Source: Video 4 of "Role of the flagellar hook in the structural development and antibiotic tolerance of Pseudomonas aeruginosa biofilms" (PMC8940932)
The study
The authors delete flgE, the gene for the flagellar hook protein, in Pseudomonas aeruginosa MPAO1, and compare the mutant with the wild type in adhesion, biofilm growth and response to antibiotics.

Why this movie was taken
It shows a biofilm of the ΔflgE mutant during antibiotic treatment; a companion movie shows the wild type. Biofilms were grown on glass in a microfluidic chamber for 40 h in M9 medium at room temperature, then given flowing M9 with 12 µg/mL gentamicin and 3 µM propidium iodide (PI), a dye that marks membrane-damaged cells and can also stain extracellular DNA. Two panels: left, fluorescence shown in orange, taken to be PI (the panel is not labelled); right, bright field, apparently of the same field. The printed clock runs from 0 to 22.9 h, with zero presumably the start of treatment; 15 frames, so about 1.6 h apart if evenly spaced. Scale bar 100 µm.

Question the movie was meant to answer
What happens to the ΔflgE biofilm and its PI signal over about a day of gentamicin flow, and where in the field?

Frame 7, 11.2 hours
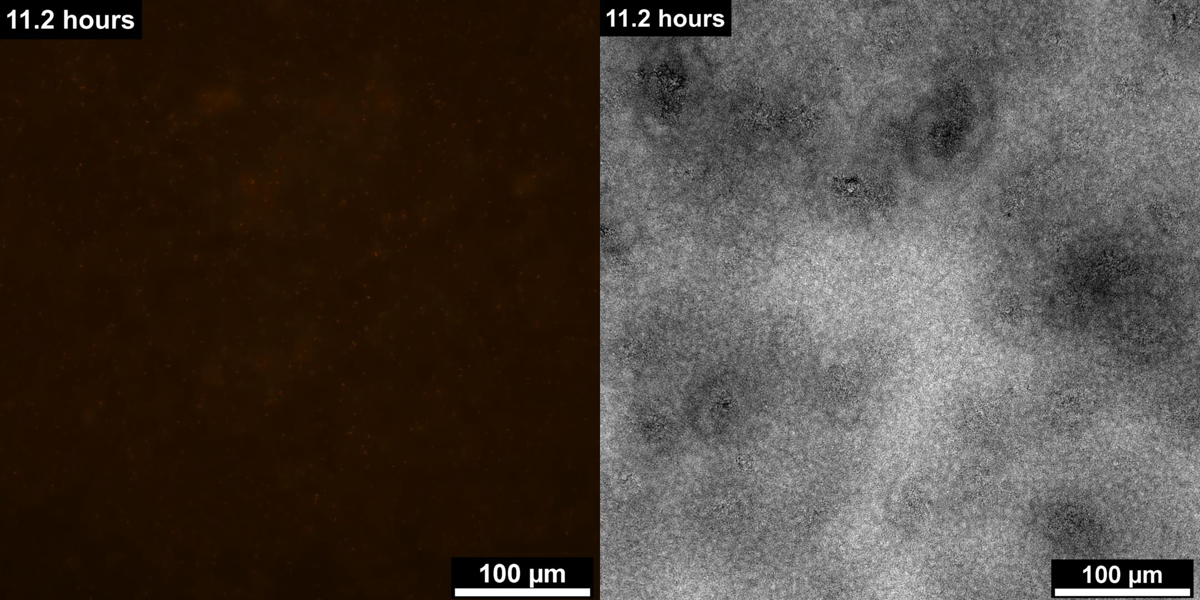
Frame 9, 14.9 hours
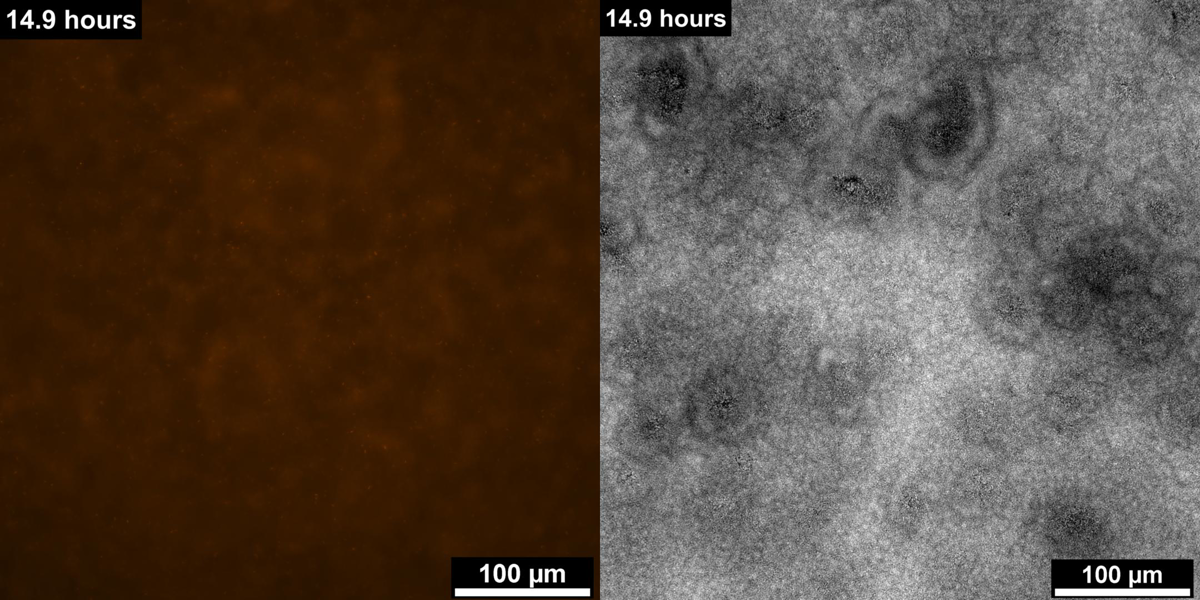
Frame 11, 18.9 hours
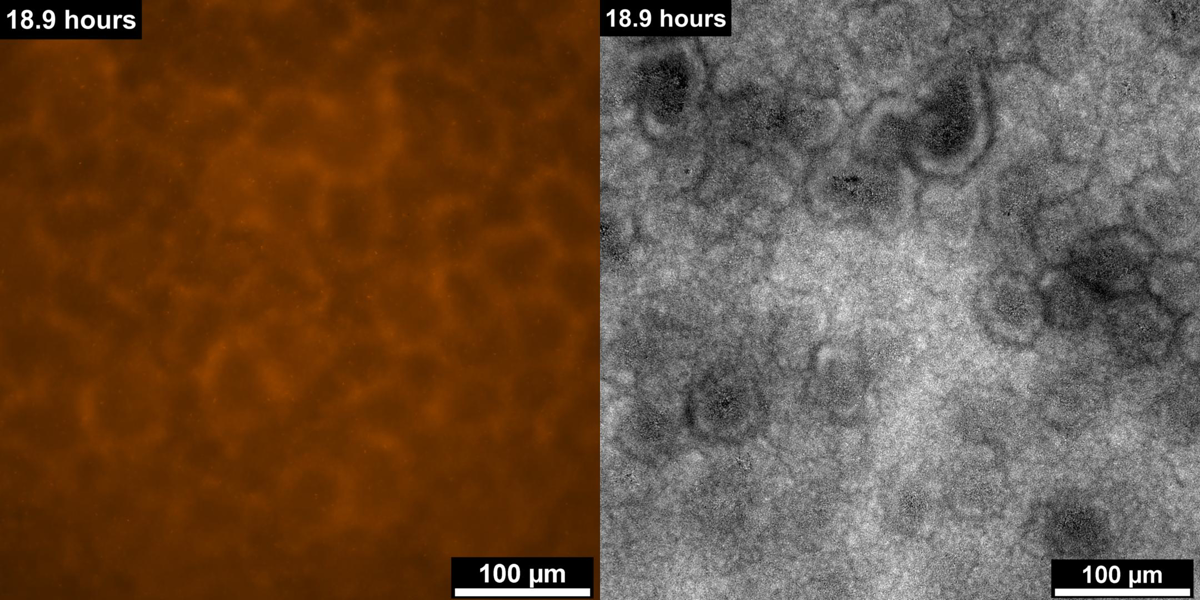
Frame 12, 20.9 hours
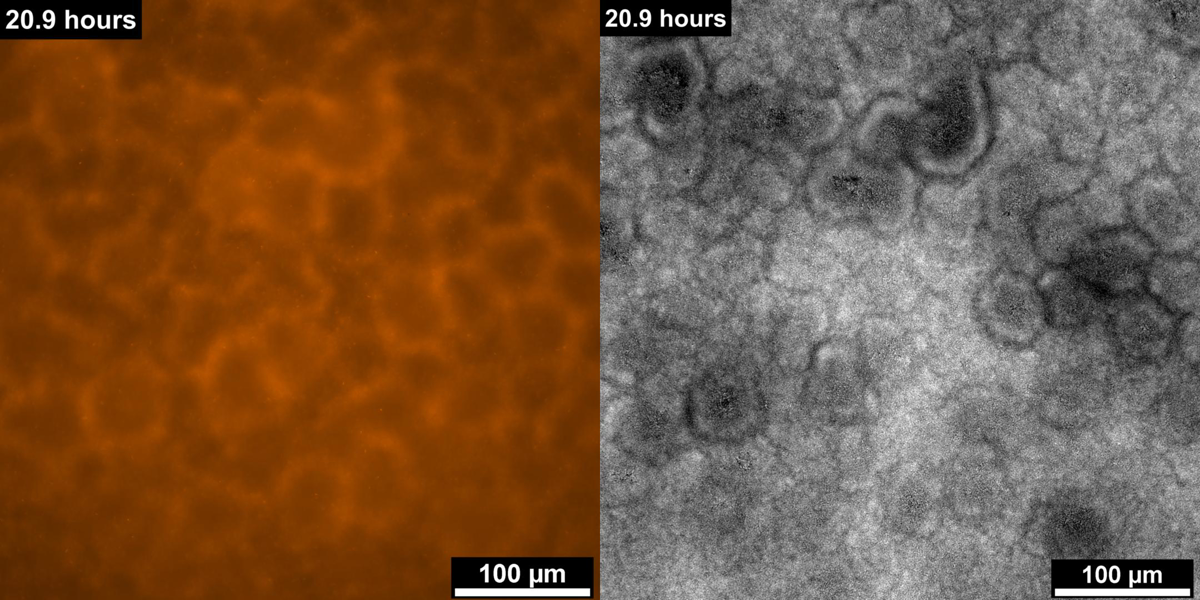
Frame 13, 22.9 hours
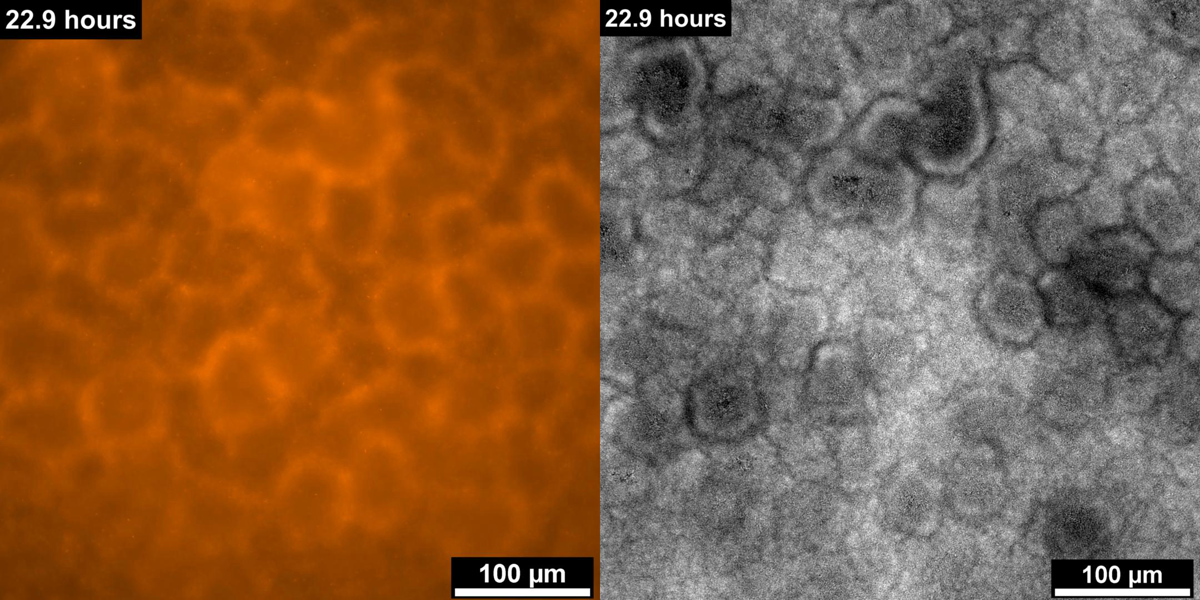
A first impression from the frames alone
PI labelling resolves into a continuous network of shared walls between cell clusters. Seen: a mottled mesh at 14.9 h becomes joined rims, mostly 30-50 µm across, by 18.9 h. Neighbouring compartments often share one stained wall instead of having two separate shells, and the pattern stays fixed to the end. Inference: stained material may fill the clefts between clusters, as damaged outer cells or released DNA trapped in intercluster matrix, rather than each cluster forming its own dead shell. Clefts are also where drug, dye and oxygen would probably arrive first. Tobramycin is known to be held up at, and to kill, the periphery of P. aeruginosa aggregates, but a field-wide shared-wall network is not explained by the background.

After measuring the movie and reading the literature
Dead-cell dye outlines packed clusters in treated biofilm
In one filmed patch of biofilm made by the hook-less mutant, a dye for damaged cells or loose DNA slowly outlined a fixed mosaic of compartments about 45 µm wide during a day of gentamicin, and the same outlines darkened in ordinary transmitted light, but the movie cannot tell touching dead shells from material filling the gaps, nor prove that the drug caused it.

A P. aeruginosa mutant without its flagellar hook builds its biofilm from round microcolonies that enlarge until they crowd each other (Movie 2). In the one treated field filmed, the boundaries of such a packed biofilm become visible during gentamicin.

What is untested comes first. No confocal stack of a packed region, DNA-specific stain or drug-free PI movie exists here, so neither the composition of the walls nor their cause can be shown.

The observation holds. The PI mesh is recognisable against the last frame from about 11-13 h (correlation 0.40, then 0.63) and nearly complete by 18.9 h (0.93). Of 110 compartments 71 are complete, median 45 µm. Of 231 borders 184 are clearly stained, and 183 of these carry a single peak about 14 µm wide; the rest are weak, so the mesh is not continuous everywhere. Forty clear rings keep a radius of 23-24 µm, though they were selected in the last frame. Walls end only 20% brighter than interiors, which themselves rise almost ninefold.

The bright-field panel shows the same mosaic. PI-defined walls end 19% darker than interiors, against 0 +/- 1% for random shifts, and darken nearly in step with PI. This agreement is not special to the mutant: PI patches in the wild type also match darker bright field, even more strongly overall. What differs is the mesh geometry, absent there. Bright-field amplitude more than triples at 14-50 µm while 2-5 µm texture is steady; PI spots do widen in the last frames, so a small late focus change remains possible.

The interpretation cannot be decided. The first reader proposed cleft-filling material instead of separate shells. The paper's confocal image after this treatment shows a PI-positive shell round a SYTO9-positive core, in one isolated mushroom, and labelled gentamicin lies outside aggregates. Two thin shells pressed together should merge in a widefield image; I did not simulate this. I favour abutting damaged peripheries (about 55%) over cleft-filling debris or DNA (about 25%). Neither alone explains why the boundaries also emerge in transmitted light; lysis or loosening is my inference.

Gentamicin is not shown to be the cause. The authors report PI in drug-free biofilm, and Fig. 5 has stained rings on both sides of the flow boundary.

The text and Figs 4-7 do not describe the mosaic, its timing or its bright-field counterpart; Figs S5 and S7 were read only as legends. A damaged periphery around a protected core is the paper's own conclusion, and tobramycin killing of aggregate peripheries is published (PMC6156191). This is a new case of a known kind, from one field.

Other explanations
1. First reader's: DNA or debris fills intercluster clefts. About 25%. For: single-peaked walls (183/184), bright-field lines appearing in step with PI; the authors attribute part of drug-free PI to eDNA. Against: nothing specific; no DNA stain, and not separable from merged shells.
2. Death or DNA release mainly from age or starvation, not gentamicin. About 13%; may coexist with either structure. For: drug-free biofilm also stains and ΔflgE biomass stagnates; stained rings lie on the drug-free side of Fig. 5. Against: the paper states PI is higher after treatment.
3. Surviving colonies expanding and pressing dead material into walls. About 4%. Against: 40 rings near-constant, though with the selection limits given; matched diameters rise 0-2%, so slight expansion is possible.
4. Focus, clearing or display artefact. About 3%. Against: no clipping, two channels agree, fine texture steady. For: PI spots widen in frames 11-13.
5. Ringed clusters alternating with unstained gaps: no support as a general rule (neighbour correlations 0.015 and 0.023, p 0.67 and 0.58, n=71), but individual dark compartments may be gaps. Interior PI is brighter where bright field is darker (rho -0.64), as overlying out-of-focus signal would give.

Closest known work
PMC8940932 (source, opened): nearest; same strain and treatment, dead rim around a live core. Left as new: the time course, the field-wide joined mesh and the matching bright-field lines.
PMC6156191 (passages opened): tobramycin kills the oxic periphery of P. aeruginosa aggregates; differs in agar-embedded aggregates, end-point confocal, no abutting mosaic reported in passages read.
PMC2654510 (passages opened): PI marks dead cells/eDNA in the centre and stalk of untreated microcolonies; opposite geometry.
PMC6482146 (passages opened): PI coronas of extracellular nucleic acid around viable adherent cells, other species.
PMC12153314 (passages opened): ΔflgE/ΔfliC tolerance through aggregation in mucus; no PI network in passages read.
PMC10666002, PMC9253323 (openings of abstracts only): periphery sequestration of antibiotic. PMC7490401 (abstract only): ~10 µm intra-colony channels in E. coli.
From memory only: reports of eDNA concentrated between or outside P. aeruginosa microcolonies; not found here, so a lead, and one that could reduce novelty.

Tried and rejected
PI leading bright field: true for normalised ratio, reversed for absolute difference; dropped. PI/bright-field coincidence as mutant-specific: came out against, wild type shows it too. Cluster/gap checkerboard: null. Interior PI versus compartment solidity: null, rho 0.18, p 0.14. Optical flow: median 2-3 px, unvalidated on changing contrast and at odds with sub-pixel registration and centroid shifts of 1-2 µm; not used. Segment number falls 135, 132, 117, 110 over frames 10-13, as noise-driven over-segmentation would give, though real merging is not excluded. Dark-line filter in Movie 2: weak but rising; contrast differs and the scale bar contaminates its p99; qualitative only.

